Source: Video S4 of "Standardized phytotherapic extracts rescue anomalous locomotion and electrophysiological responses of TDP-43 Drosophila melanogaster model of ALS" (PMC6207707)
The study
The authors use adult male flies with motoneuron knockdown of TBPH, the fly homolog of TDP-43, as a model of amyotrophic lateral sclerosis. They test two plant extracts given in food, using climbing, activity, sleep and flight-muscle recordings, and also expose flies to the volatile anaesthetics diethyl ether and chloroform.

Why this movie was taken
It is a comparison with another genotype. It shows a Shaker (SH) fly, a voltage-gated potassium channel mutant, not a TDP-43 knockdown fly. The supplement's legend gives the treatment as chloroform; the main text cites this video while discussing both ether and chloroform, so the agent rests on the legend. Single colour view of a fly on a dark surface, without fluorescent markers, panels or printed labels. Vapour dose, exposure time, frame interval and scale are not stated for the movie. The file has 762 frames, about half of them distinct.

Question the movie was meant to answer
What, if anything, do the body, legs and wings of a Shaker fly do after chloroform is supplied?

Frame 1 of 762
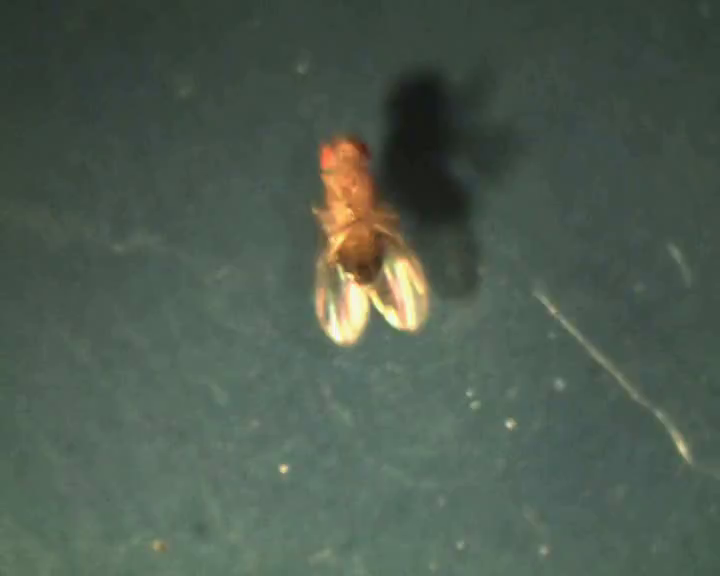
An adult Shaker fly is being used to read out how excitable its motor system is: motoneurons in the thoracic ganglion drive the leg muscles, the small steering muscles that set wing posture, and the large indirect flight muscles that power wingbeats. Shaker encodes a Kv1-type channel whose fast potassium current normally helps end each action potential. From other work, losing it prolongs depolarisation at nerve terminals, lets in more calcium and releases more glutamate onto muscle; the gene is named for the leg shaking mutants show under ether.

Chloroform vapour would enter through the spiracles and tracheae and probably depress central circuits, stopping coordinated behaviour. The test is whether hyperexcitable motor axons still drive legs or wings once that control is lost, or whether the fly simply goes limp.

Here the fly holds its head, thorax and dark-tipped abdomen roughly in line, with its wings parted in a V beside the abdomen rather than folded over one another. Short leg segments project beside the body, and the shadow suggests further outstretched limbs. The parted wings could reflect altered steering-muscle tone or just how the fly is lying. One frame cannot show whether it is anaesthetised, nor whether anything is trembling.

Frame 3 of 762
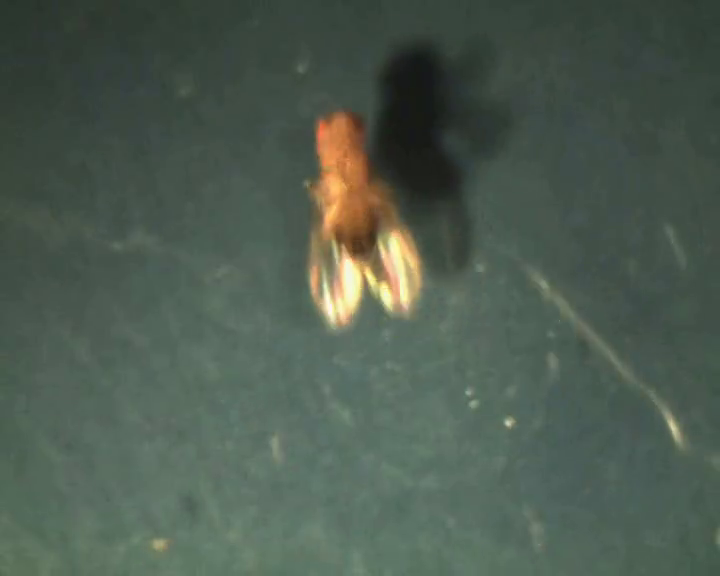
The fly shows no clear motor output of its own over these two frames. Its whole body shifts slightly headward, but a fibre and several specks on the surface shift and smear along with it, so the fly was most likely carried with its support as that was moved, rather than walking or jerking. The body axis stays straight and the wings keep the same parted V, with no sign of a wing stroke or a change in the steering-muscle tone that sets their angle.

The legs beside the thorax are softened by the same motion blur, so a fine tremor, the sign most expected from prolonged transmitter release at Shaker motor terminals, can be neither claimed nor excluded here. Being carried without visible righting or stepping fits an anaesthetised fly, but the interval is too brief to tell that from a fly simply holding still.

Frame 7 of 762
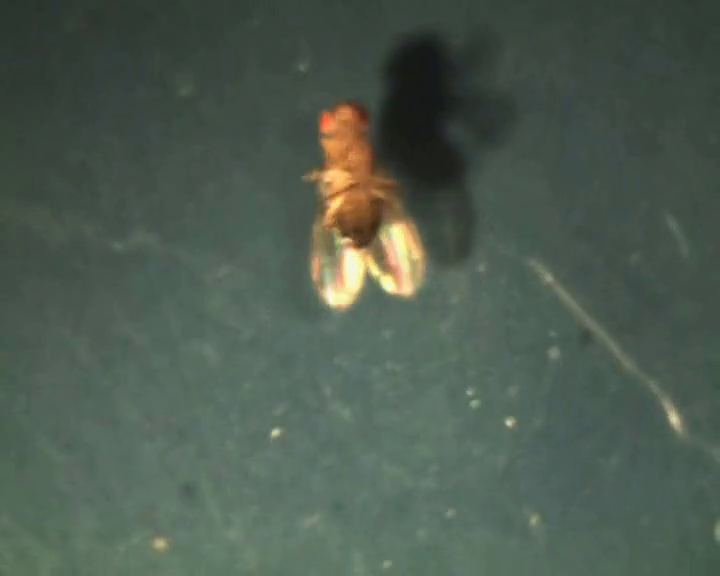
The fly still shows no motor output that can be separated from movement of the whole scene. Body, wings and the nearby fibre end up slightly further headward together, and the wings keep their V, so neither the flight muscles nor the steering muscles have visibly changed the wing posture. Wings and body look shorter only because the motion smear has cleared.

The sharper view does show posture better. Pale leg segments and a thin dark line cross the body at the thorax-abdomen junction, and the abdomen appears to lie over the wing bases. The fly is therefore probably on its back, with its legs drawn over its underside, although a dorsal view with spread wings is not excluded. If it is supine, the absence of any righting attempt would fit central depression by the anaesthetic, and the V may be wings splayed beneath the body rather than steering-muscle tone. Blur in the earlier frame prevents comparing leg positions, so tremor remains untested.

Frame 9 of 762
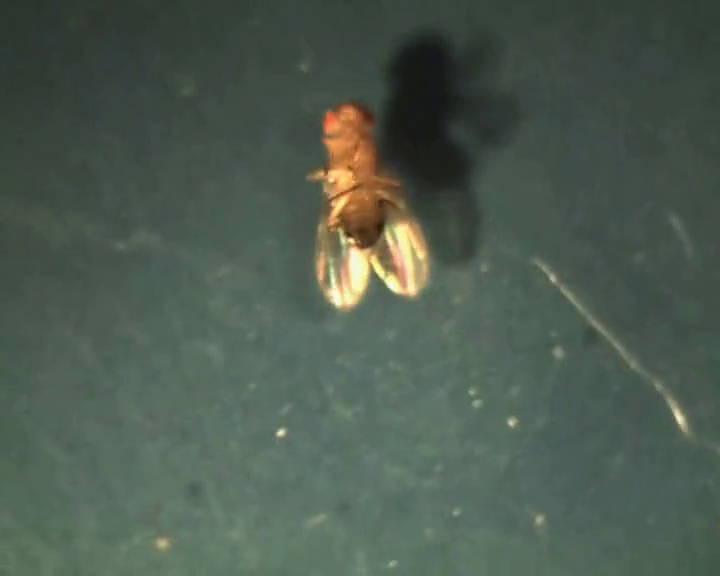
The fly still produces no visible movement of its own: body, wings, fibre and specks shift sideways together by about the same amount, so the scene was carried again. This is the first interval with legs clear enough to compare. The pale segments projecting on each side at the thorax-abdomen junction, and the thin dark line across the body, keep their places relative to the abdomen, so no leg made a large jerk or step. The wings hold the same V.

Shaker motor axons are therefore not driving obvious leg or wing movement at this moment. That could mean chloroform has quieted the circuits that trigger motoneuron firing, or simply that these frames fall between bouts, since shaking is intermittent and the interval is only two frames. Tremor smaller than the remaining softness of the leg edges would also be missed. The supine reading remains probable, with the abdomen still appearing to lie over the wing bases.

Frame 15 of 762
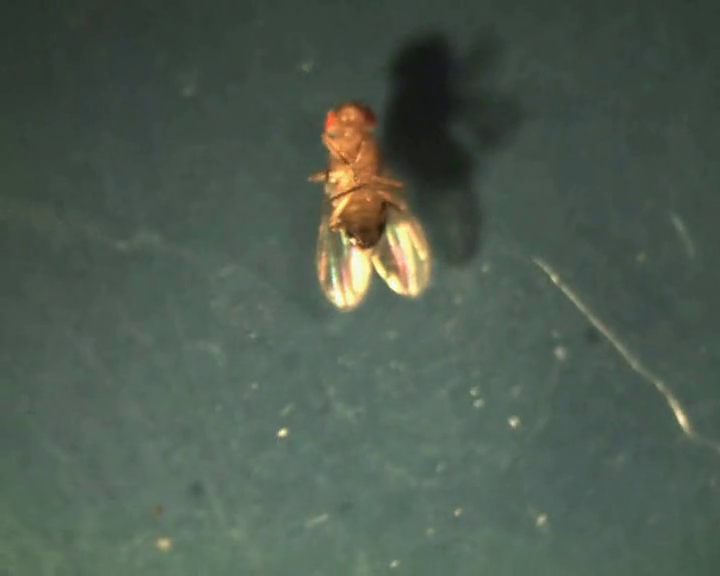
The fly remains motionless, and the sharper view strengthens the case that it is lying on its back. Thin leg segments, probably the forelegs, now show as lines converging over the thorax behind the head, while other segments cross the thorax-abdomen junction, as expected when the underside faces the viewer. These lines emerge as texture on the abdomen also clears, so they were most likely already there rather than newly flexed, although a small foreleg shift cannot be excluded.

The legs at the junction, the abdomen and the wing V hold their relative positions, and the limb-like lobes of the shadow stay put too, which argues against a large swing of any raised leg. A supine fly that neither rights itself nor steps is consistent with chloroform suppressing central motor drive. The missing Shaker current alone is evidently not producing visible shaking at this moment, perhaps because too few motoneuron spikes are being triggered, though the interval is still brief.

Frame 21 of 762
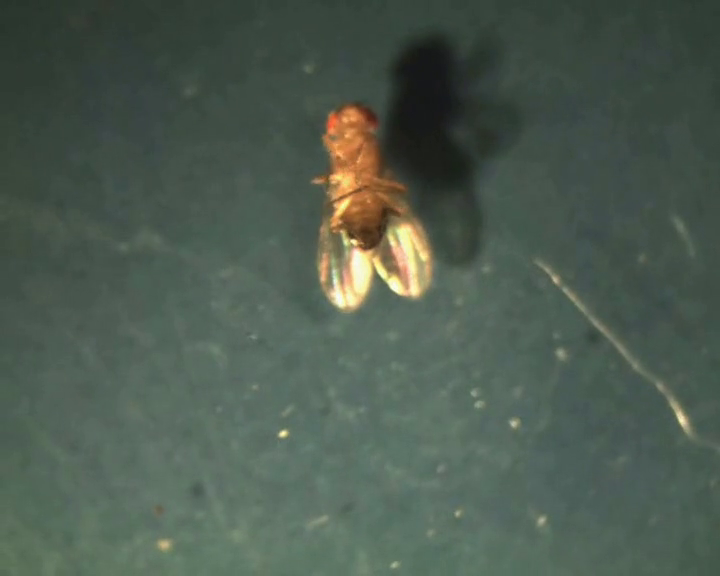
The Shaker fly stays still, with no leg shaking, wing movement or righting attempt visible over these six frames. The leg segments crossing the thorax-abdomen junction keep their positions against the abdomen, the wings hold their V, and the slight shift of the body is shared by the surface. The foreleg lines over the thorax are fainter at the end, but fine texture fades elsewhere too, so this reads as lost image detail rather than the forelegs being withdrawn.

The quiet period is now a little longer, which makes continuous, large-amplitude shaking unlikely at this stage. Losing the Shaker current would amplify release when a spike reaches the motor terminal, but it need not start spikes by itself, so quiet central circuits probably leave the muscles undriven. Intermittent bouts and fine tremor remain possible, and no frame so far shows whether chloroform has taken effect.

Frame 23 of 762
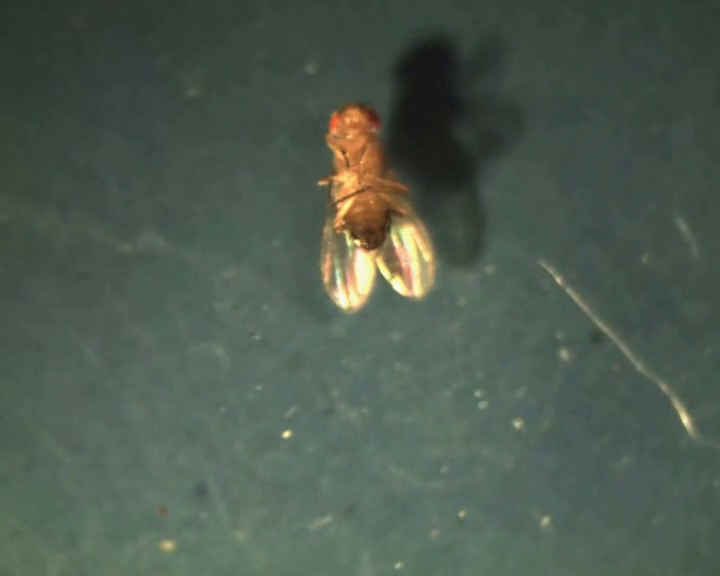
The Shaker fly makes its first small leg movement, with no righting, stepping or wing stroke. One leg tip projecting beside the thorax-abdomen junction draws in toward the body, by about 2% of the head-to-wingtip length since frame 19, while the tip on the opposite side does not move measurably against the wings. Head, abdomen, wings and surface fibre also shift sideways together, but that is the scene being carried and cannot account for one leg moving alone.

The foreleg lines over the thorax are distinct again, close to their earlier places. This supports the view that the forelegs never withdrew, and it strengthens the supine reading. The foreleg on the side of the drawn-in leg looks darker, so it may have turned slightly too.

A few motoneuron spikes probably reached one leg, or its tone changed. A single small displacement is not shaking, so the motor axons lacking normal Shaker current are not yet driving repeated contraction. Whether the quiet reflects chloroform or a pause between bouts remains open.

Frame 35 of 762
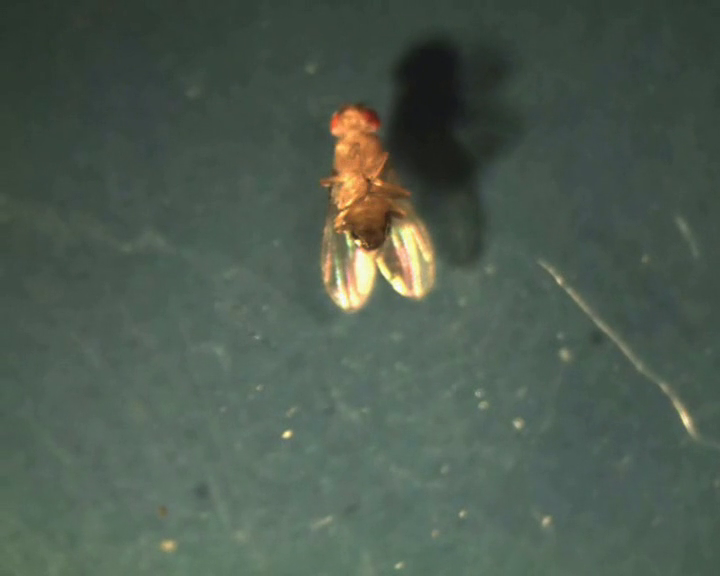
The Shaker fly now moves its legs clearly and turns its head, the first large motor output separable from movement of the scene. It holds still until about frame 29. By frame 31 the foreleg lines over the thorax have vanished while the dark line across the abdomen stays sharp. By the end that line has gone too, and leg segments converge at the thorax-abdomen junction, with one bent leg along the opposite side of the thorax. Over the same frames one eye becomes less exposed and the other more, so neck muscles have probably begun to turn the head. The surface fibre barely shifts. Legs sweeping across the underside make the supine reading nearly certain.

Motoneurons are evidently firing and the neuromuscular junctions still work, at the neck as well as in the legs. The trunk axis and wing V hold, so nothing drives righting or flight. Prolonged release from Shaker terminals could strengthen such contractions, but one abrupt repositioning is not rhythmic shaking and could be residual voluntary movement or a reflex.

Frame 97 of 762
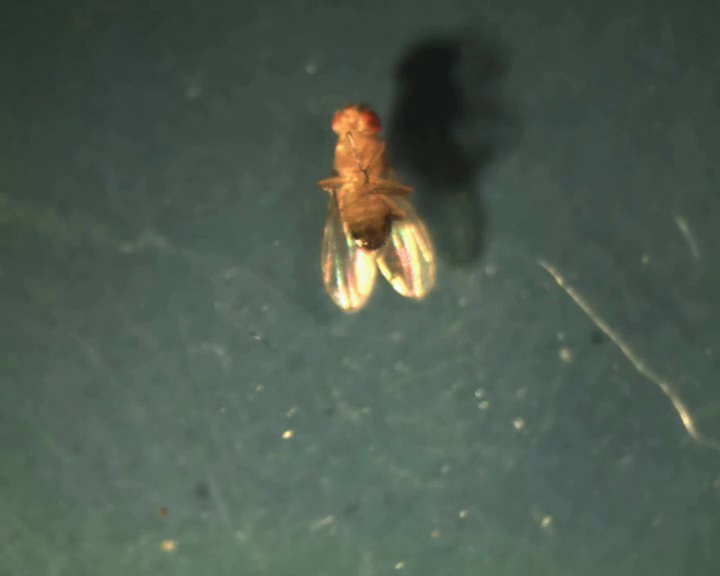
The Shaker fly keeps moving its legs in separate bouts while its trunk and wings stay still, so the earlier repositioning was not a one-off. Leg positions change until about frame 55, then hold almost still for some 30 frames, then change again from about frame 87. The dark line across the front of the abdomen returns and persists through the pause, then is gone at the end along with the pale leg segment beside it, uncovering the banded abdomen. That line was therefore part of a leg, probably a hind leg. A thin segment, probably of a foreleg, also reappears over the thorax behind the head. One eye gradually recedes while the other becomes more exposed, so the head is still slowly turning.

Motoneurons to more than one leg thus seem to be recruited repeatedly, while nothing drives righting or a wing stroke. That fits depressed central coordination with motor axons still firing, where a missing Shaker current would probably prolong release from each spike. The legs step to new positions and rest there rather than oscillating from view to view, so this is repeated repositioning, not sustained shaking. Residual voluntary or reflex movement remains possible.

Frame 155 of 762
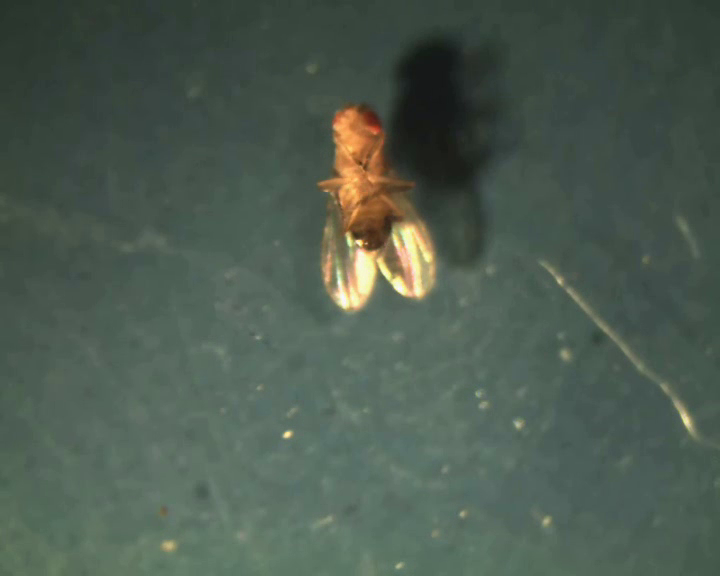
The Shaker fly drives its legs in two further bouts while it stays on its back, one running to about frame 125 and a smaller one starting near frame 151, with a pause between. The dark leg line across the front of the abdomen returns, reaching the wing base, is withdrawn again, and is then replaced by paler segments that fold over the same area and hide the banding uncovered earlier. The thin foreleg line behind the head also disappears. One leg region thus goes through repeated cycles, which strengthens the case for recurrent motoneuron firing over a single reflex.

The neck muscles probably turn the head further, most clearly around frames 111 to 117: one eye is lost from view as the other becomes more exposed, a reciprocal change that a foreleg covering one eye would not give. The trunk axis and wing V hold, and there is no righting or wing stroke.

Prolonged release from Shaker terminals could enlarge each contraction, but central circuits may be patterning these strokes. The legs hold each new position between bouts, which argues against sustained shaking, though very fine tremor could go unseen.

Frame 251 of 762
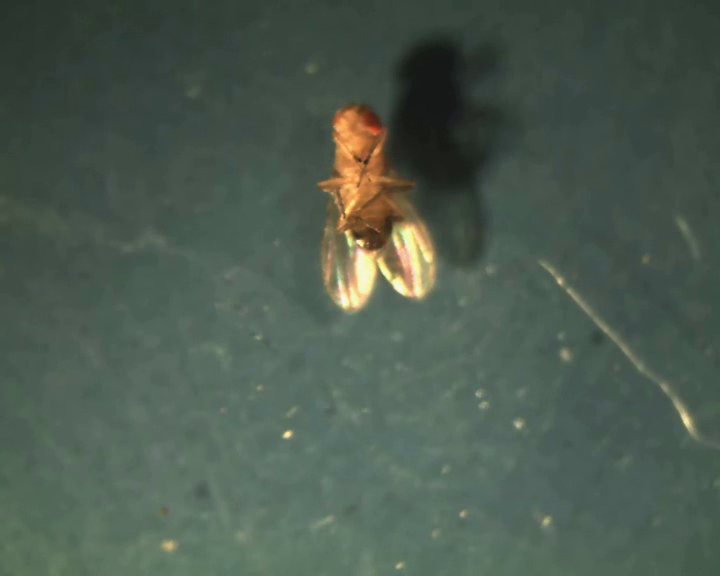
The Shaker fly's leg output is winding down: its legs make small adjustments until about frame 185, then settle into a flexed posture over its underside. The pale segments folded across the front of the abdomen shift toward one wing base and form a sharper angle, and a thin segment, probably of a foreleg, becomes clearer along the thoracic midline. From about frame 203 these positions barely change, while the wing V and trunk hold. The head also keeps its turned position, with one eye out of view and the other well exposed.

Large-amplitude shaking should have scattered the leg positions between views, so their near-constancy argues against it here, though fine tremor could go unseen. Motoneuron firing has probably fallen, perhaps as chloroform deepens central depression, with little drive left for prolonged Shaker-terminal release to amplify. The folded legs could reflect residual flexor tone or passive rest, and a pause between bouts remains possible.

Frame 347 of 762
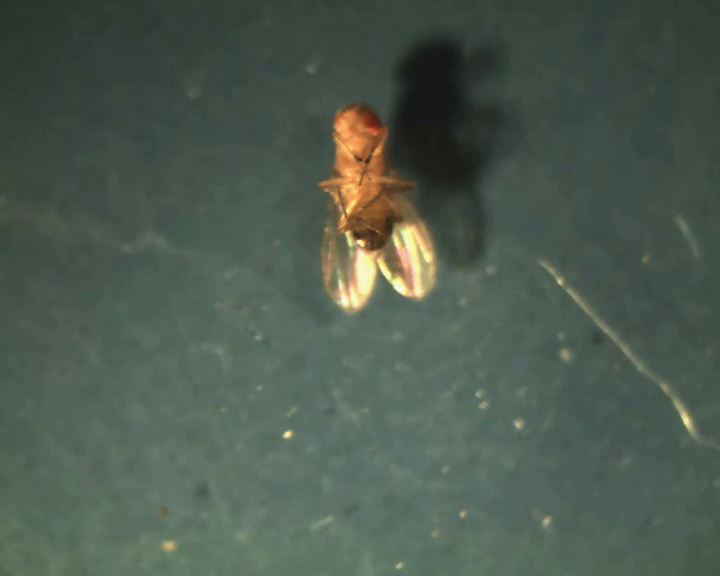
The Shaker fly has stayed almost completely still on its back, so the leg quieting seen earlier has become a sustained lull. The forelegs keep their crossing over the thorax, the segments projecting at the thorax-abdomen junction stay put, and the wing V, head and trunk hold throughout. The one change is a very slow creep: the hind-leg segment over the front of the abdomen slides by about 1% of the head-to-wingtip length over the whole interval, while the wings stay put. Motion so slow and smooth suits folded legs relaxing as tone falls better than contractions.

Successive views repeat nearly the same leg posture, which weakens the idea of a brief pause and makes ongoing large-amplitude shaking very unlikely here. Loss of Shaker current is evidently not enough to keep these leg muscles visibly moving. Probably chloroform has reduced the central drive or sensory input that triggers motoneuron spikes, though direct depression of axons or synapses could look the same. Very fine tremor remains untested.

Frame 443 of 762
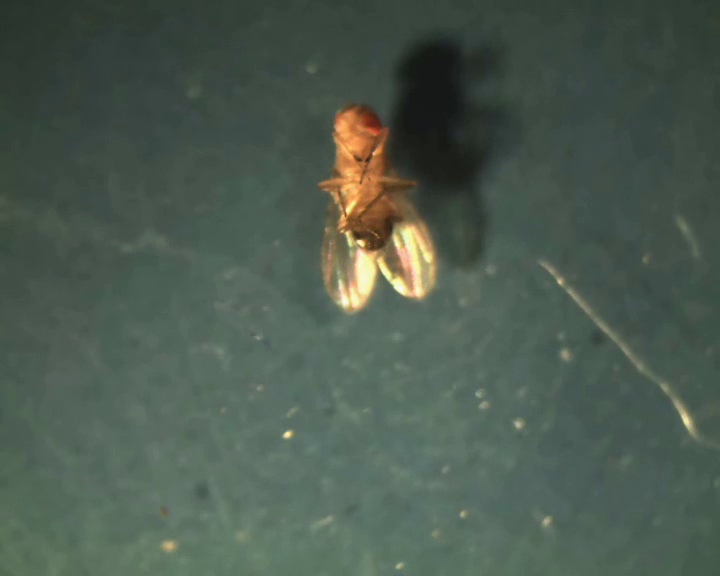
The Shaker fly's near-silence continues: it lies supine with the same flexed legs, and neither righting nor wingbeats appear. One tiny event interrupts it. At about frames 389 to 395 the hind-leg segment angled over the abdomen slips by less than 1% of the head-to-wingtip length and stays there, and the foreleg tips over the thorax rearrange very slightly at about the same time. The projecting legs, head and wing V keep their places.

A step this small that does not spring back fits a folded leg slipping as tone falls, though a weak, isolated motoneuron burst cannot be excluded. The lull now spans roughly 240 frames since about frame 203 with no rebound bout, which favours lasting suppression over a pause between bouts. Hyperexcitable Shaker terminals can amplify only the spikes that reach them, so chloroform has probably silenced the drive upstream, or blocked conduction or transmission itself. Without a recovery phase or a stimulus, reversible anaesthesia cannot be told from lasting injury or death.

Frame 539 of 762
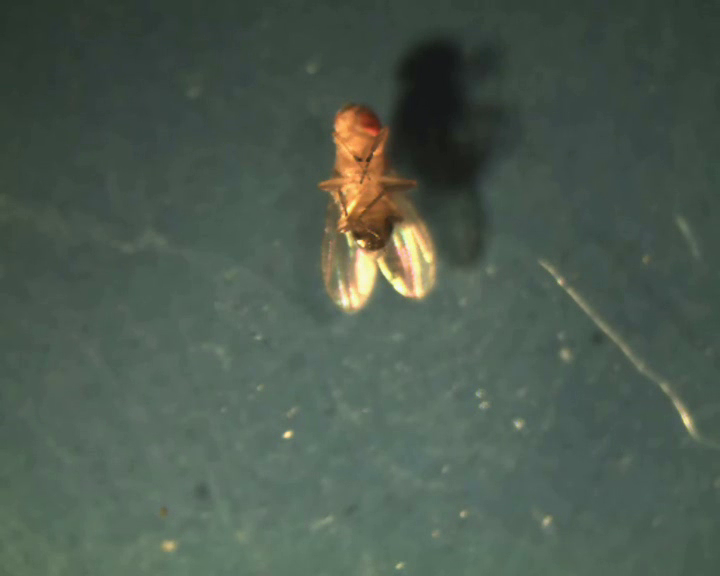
The Shaker fly remains motionless on its back, with no leg bout, righting attempt or wingbeat in any view of this interval. The crossed forelegs, the segments at the thorax-abdomen junction, the folded segments over the abdomen and the wing V all hold. Slight differences at the abdomen tip are no larger than the loss of fine image detail, so they do not show an abdominal contraction.

The lull has now lasted about 336 frames. The thin foreleg segments stay narrow and in the same place from view to view, which also argues against sustained moderate tremor, since that should smear or displace them. The motor terminals are therefore probably receiving few or no spikes, or transmission has failed, so the missing Shaker current has no visible effect. The agent's site of action remains unresolved, and without a recovery or a stimulus, so does whether this state is reversible.

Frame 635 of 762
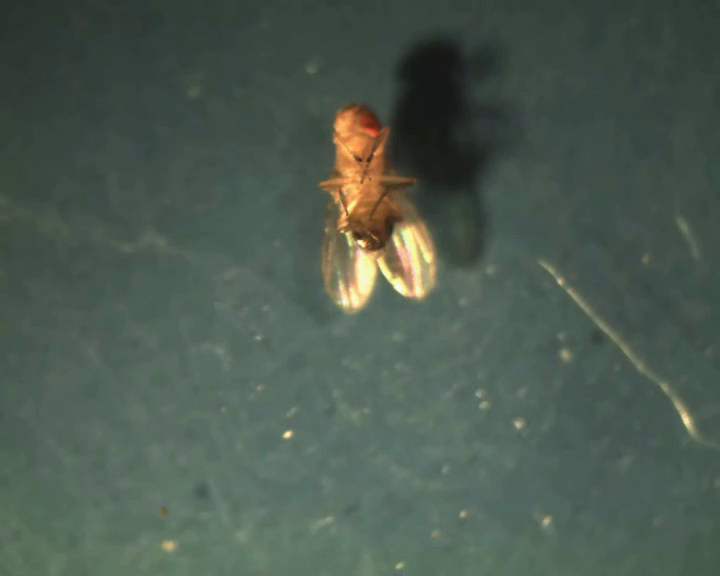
The Shaker fly's long lull is broken by a small slip of one hind leg, while the rest of its motor system stays nearly silent. The leg posture holds to frame 565. By frame 567 the dark hind-leg segment slanting across the front of the abdomen has jumped to a steeper angle, exposing more dark abdomen; the move slows within about ten frames and then goes on as a gradual creep to the end of the interval. The leg segment projecting on one side of the thorax-abdomen junction shifts slightly with it, and the fine segment near the abdomen tip is displaced. The crossed forelegs barely change, and the head and wing V do not follow.

A sudden slip followed by slowing creep in the same direction is what a folded leg would do if it lost its hold as flexor tone fell, so passive relaxation seems likelier than a burst in hind-leg motoneurons, though a weak burst could have started it. It is not shaking, and with no righting or wing stroke it does not show recovery. If it was active, the missing Shaker current could have enlarged it, but nothing here tests that.

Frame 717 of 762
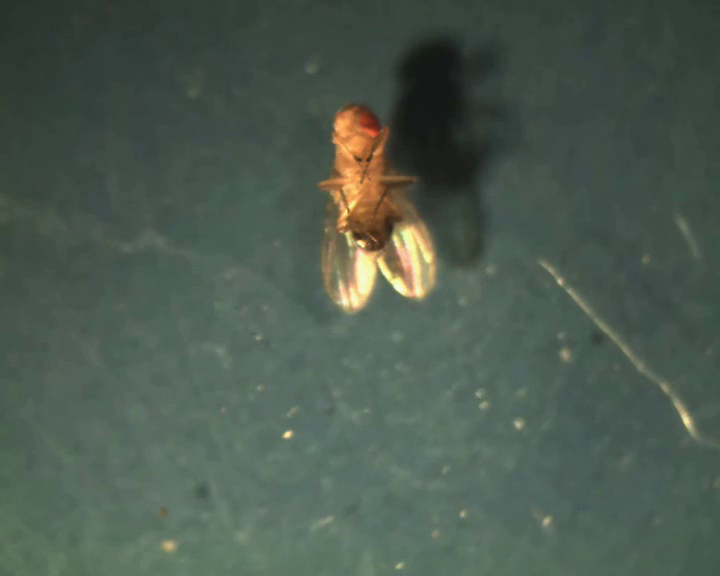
The Shaker fly shows no leg bout, abdominal bending, righting attempt or wingbeat, but its folded legs keep settling. The steepened hind-leg segment creeps a little further in the same direction. Then, from about frame 693 to 707, a second leg segment on the opposite side, running from the projecting leg back toward the abdomen and probably part of a middle leg, slips by about 1% of the head-to-wingtip length and stays there; the opposite projecting segment shifts minutely too. The forelegs stay crossed, and the head and wing V hold.

The earlier hind-leg slip was therefore neither the start of a shaking bout nor the first sign of waking. Small, one-way slips in different legs, none of which spring back, fit folded legs giving way as muscle tone falls better than twitches, though weak isolated motoneuron bursts remain possible. Motor terminals lacking Shaker current still appear to receive too few spikes to amplify, probably because chloroform keeps central drive, conduction or transmission suppressed. Fine tremor and reversibility remain untested.

